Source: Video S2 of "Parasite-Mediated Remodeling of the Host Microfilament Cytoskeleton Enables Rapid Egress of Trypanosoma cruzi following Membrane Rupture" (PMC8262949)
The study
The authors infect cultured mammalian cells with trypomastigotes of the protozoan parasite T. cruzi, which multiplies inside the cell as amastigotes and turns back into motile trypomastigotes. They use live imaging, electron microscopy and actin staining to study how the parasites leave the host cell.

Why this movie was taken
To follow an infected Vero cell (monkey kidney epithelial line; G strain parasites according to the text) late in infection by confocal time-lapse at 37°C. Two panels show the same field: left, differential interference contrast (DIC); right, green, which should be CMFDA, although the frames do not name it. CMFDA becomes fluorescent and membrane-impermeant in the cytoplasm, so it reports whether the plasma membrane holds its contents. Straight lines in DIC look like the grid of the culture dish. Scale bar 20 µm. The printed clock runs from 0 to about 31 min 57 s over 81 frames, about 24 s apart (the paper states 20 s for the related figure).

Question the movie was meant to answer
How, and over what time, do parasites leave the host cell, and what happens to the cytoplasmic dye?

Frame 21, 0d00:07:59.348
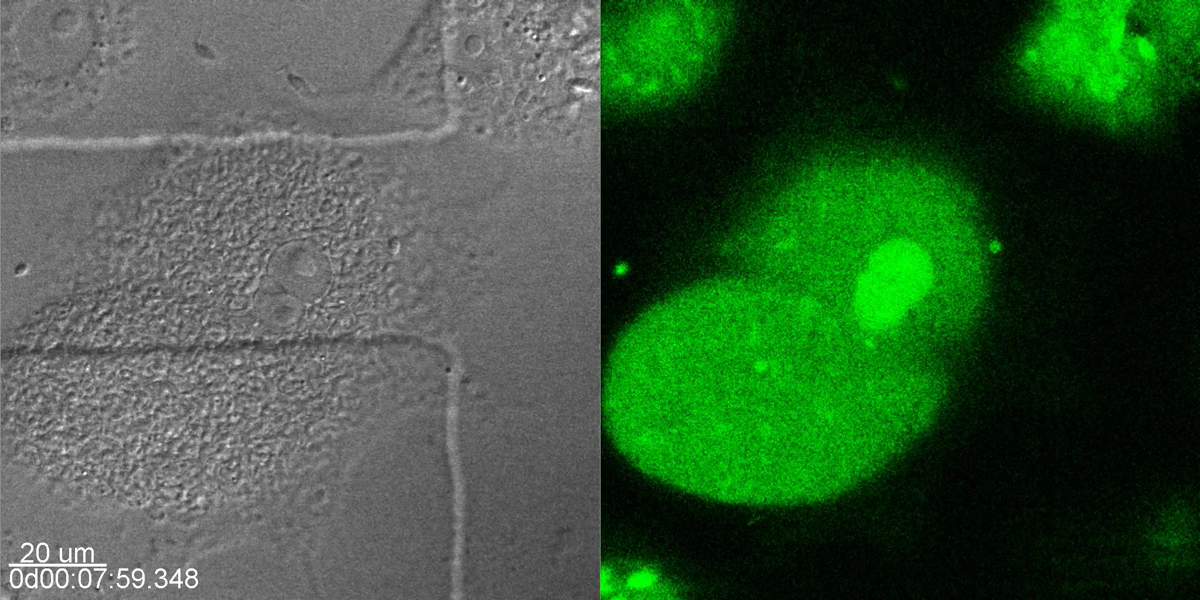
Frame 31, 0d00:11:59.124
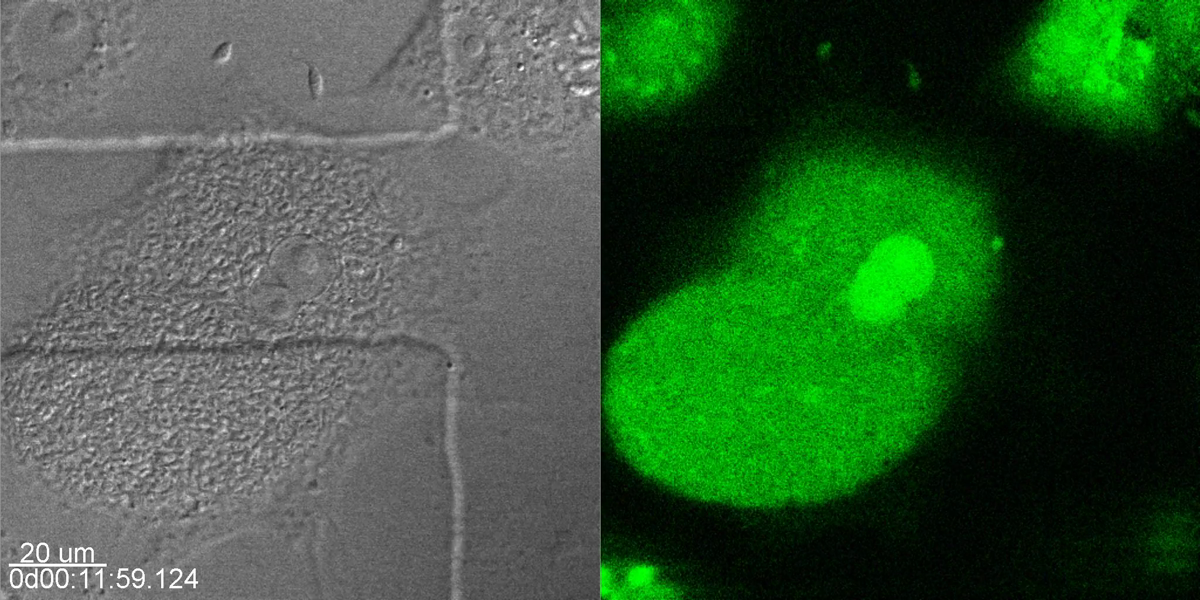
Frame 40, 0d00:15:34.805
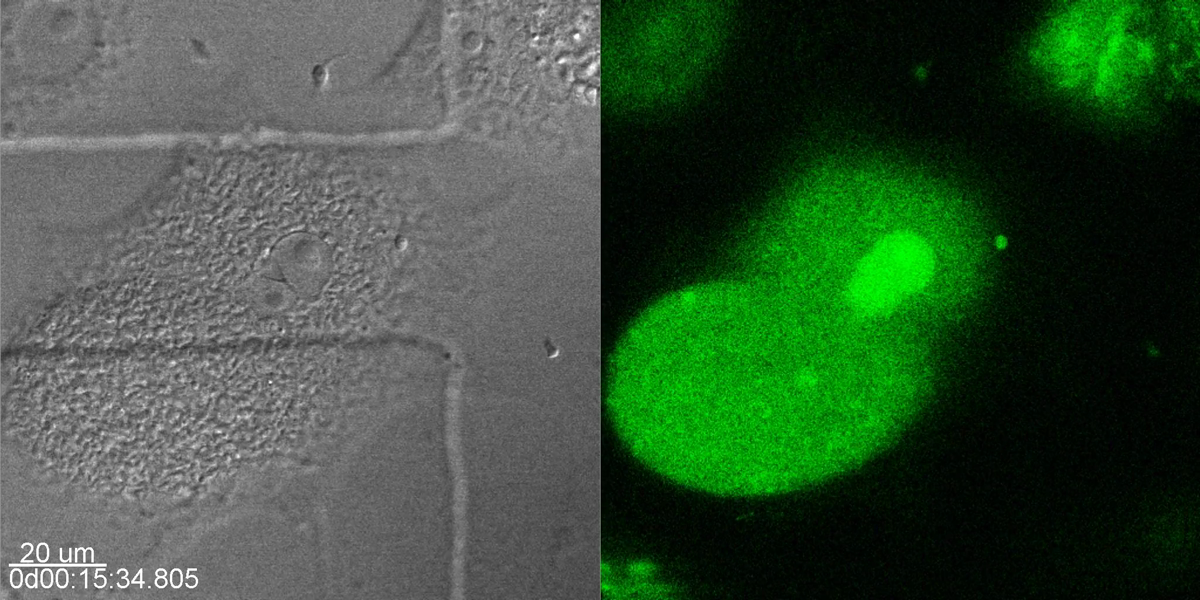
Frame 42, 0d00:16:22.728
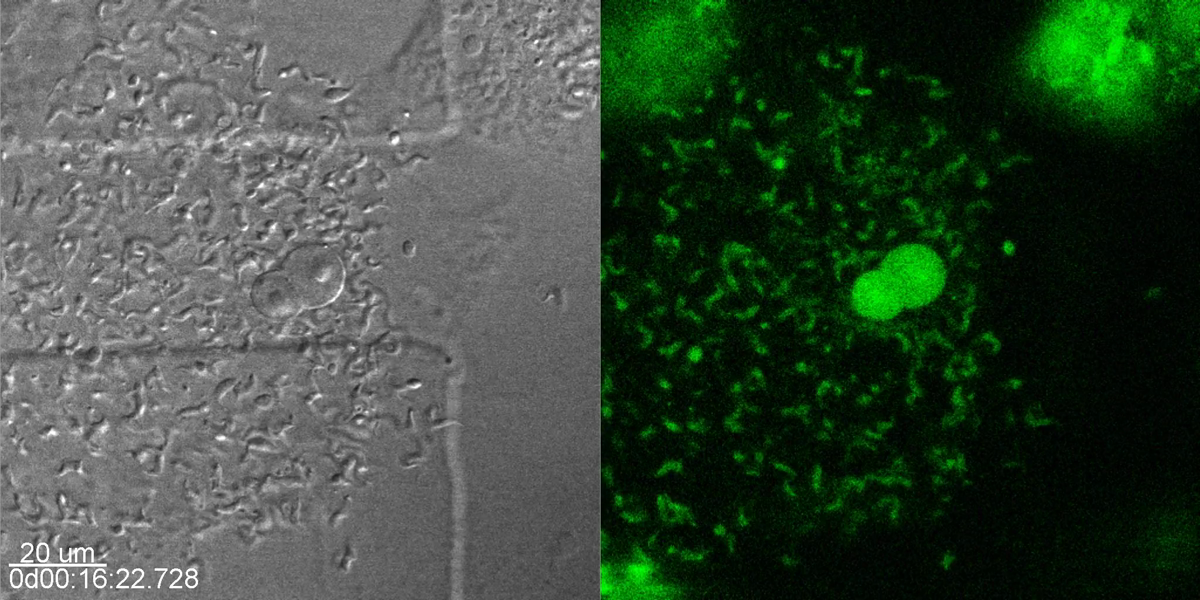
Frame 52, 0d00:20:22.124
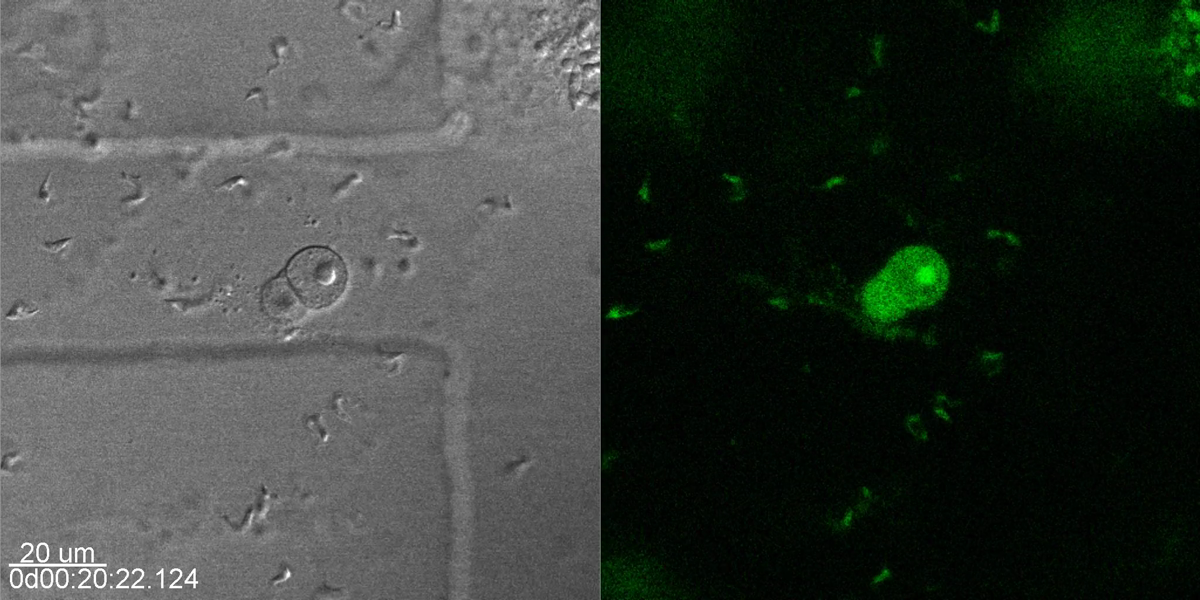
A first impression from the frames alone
Dye loss forms a gradient that crosses the cleft at the first frame of rupture. The notes record at frame 41 a loss of about half near the open flank on both sides of the cleft, but only about a tenth at the far rim of the swollen lobe. Both lobes are empty one frame later. This favours one connected binucleate cytoplasm draining through one opening, and suggests that crowded parasites slow the escape of dye. If so, the intensity step seen between lobes for 15 minutes reflects height or packing, not a membrane. Two overlapping cells tearing together remain possible.

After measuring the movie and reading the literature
Dye drains from torn side across both lobes
When one parasite-filled cell bursts, its dye is lost first along the torn side and last at the far side, and the loss crosses the cleft between its two bulges as a shared interior would allow, but this one event cannot prove that sharing, a single hole, or slowing by crowded parasites.

Three tests would settle the interpretation and none can be run here: a membrane marker at the cleft, bleaching one lobe, and imaging at 1 s or faster. What follows on continuity rests on one cell and one frame.

A Vero cell packed with trypomastigotes bulges in two lobes with a cleft between. In frame 41, the first frame of rupture, parasites spill from the upper-left flank and dye is lost unevenly. Relative to frame 40, 0.42 remains at the lower lobe's flank edge, about 0.6 in the upper lobe near the flank and 0.94 at the lower lobe's far rim. One frame later the cytoplasm is almost empty, though the nuclei keep dye.

The gradient is real. Distance from the flank explains about 60% of the variance and lobe identity adds almost nothing; shifting the drawn lines changes little, and earlier frames give 0.003 to 0.09. A shared cytoplasm is the best reading, about 75%: the lobes start equally bright, DIC texture jumps in both together, and one joined nuclear pair remains with none under the lower lobe. The older brightness step probably reflects height or focus.

Several results go the other way. There are two minima with a ridge near the cleft, and two sources fit better than one, so a single opening is not established. The lobe interval (-0.18 to 0.15) leaves room for a modest barrier. Two cells tearing together remain possible.

Elsewhere, 2 of 4 other egress movies show a gradient: S3 over several frames, and HeLa S7 for about one frame by fit (R2 0.65). S4 empties between frames. S8 loses dye without a detected gradient although parasites stay packed, which speaks against crowding as a general cause. None of these cells has a cleft, so continuity was not retested. Crowding is untested in the main movie, and S3's roughly 90-s decay could equally reflect a small hole or protein-bound dye.

The source paper prints these frames as Fig 2A, a graded S3 frame as Fig 3 and the HeLa cell as Fig S1A, marks rupture sites in Figs 2-5, and describes sudden or instant loss without a spatial measure. The nearest opened papers besides it report a single pore in Plasmodium egress and population-level T. cruzi egress. What is left is a measured gradient in one cell, largely expected from drainage at a local tear.

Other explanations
1. Two overlapping cells tearing together (about 20%). For: two minima, sharp lower-lobe outline, lobe interval allowing a modest step. Against: simultaneous DIC change, one nuclear pair, no measured lobe offset. Not excluded.
2. One cell with two openings or a tear spanning both lobes (about 40%, compatible with connection). For: better two-source fit, parasites spilling along both lobes. Against: geometry could mimic two minima.
3. Height or focus loss as parasites leave (contributes; about 10% as main cause). For: focus flickers and the edge moves. Against: the between-parasite floor falls and the focus-matched fit holds.
4. Raster timing, bleaching, saturation or display (under 5%). Against: variation along rows, flat controls, 0.0003 of pixels saturated.

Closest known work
PMC8262949 (opened; nearest): same cell and frames, local rupture marked, sudden dye loss. Left as new: the measured gradient and the absence of a detected lobe step, in one cell.
PMC5824807 (passages opened): Plasmodium berghei gametocytes leave red cells through a single pore before membrane breakdown. Same: local opening first. Differs: parasite, host, no cytosolic dye gradient in the passages read.
PMC13228002 (passages opened): T. cruzi egress by impedance and imaging; population level, no single-cell dye loss in the passages read.
PMC5353685 (not opened, search opening only): Chlamydia inclusion rupture, then rapid host lysis.
No direct match in searches.

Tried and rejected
Raster timing: rejected by variation along rows. Frame 40 as sole baseline: focus dip, so a focus-matched baseline was added. Lobe areas as a sign of volume exchange: changes correlate positively (0.76), which I read as focus, not exchange. Single point source: about equal to a line, worse than two sources. Injected lobe step: it only adds the injected amount (uninjected near-cleft difference 0.064 log units, lower lobe higher), so it is not a power test. Diffusion constant from frame 41: not attempted, rupture time and hole size unknown.

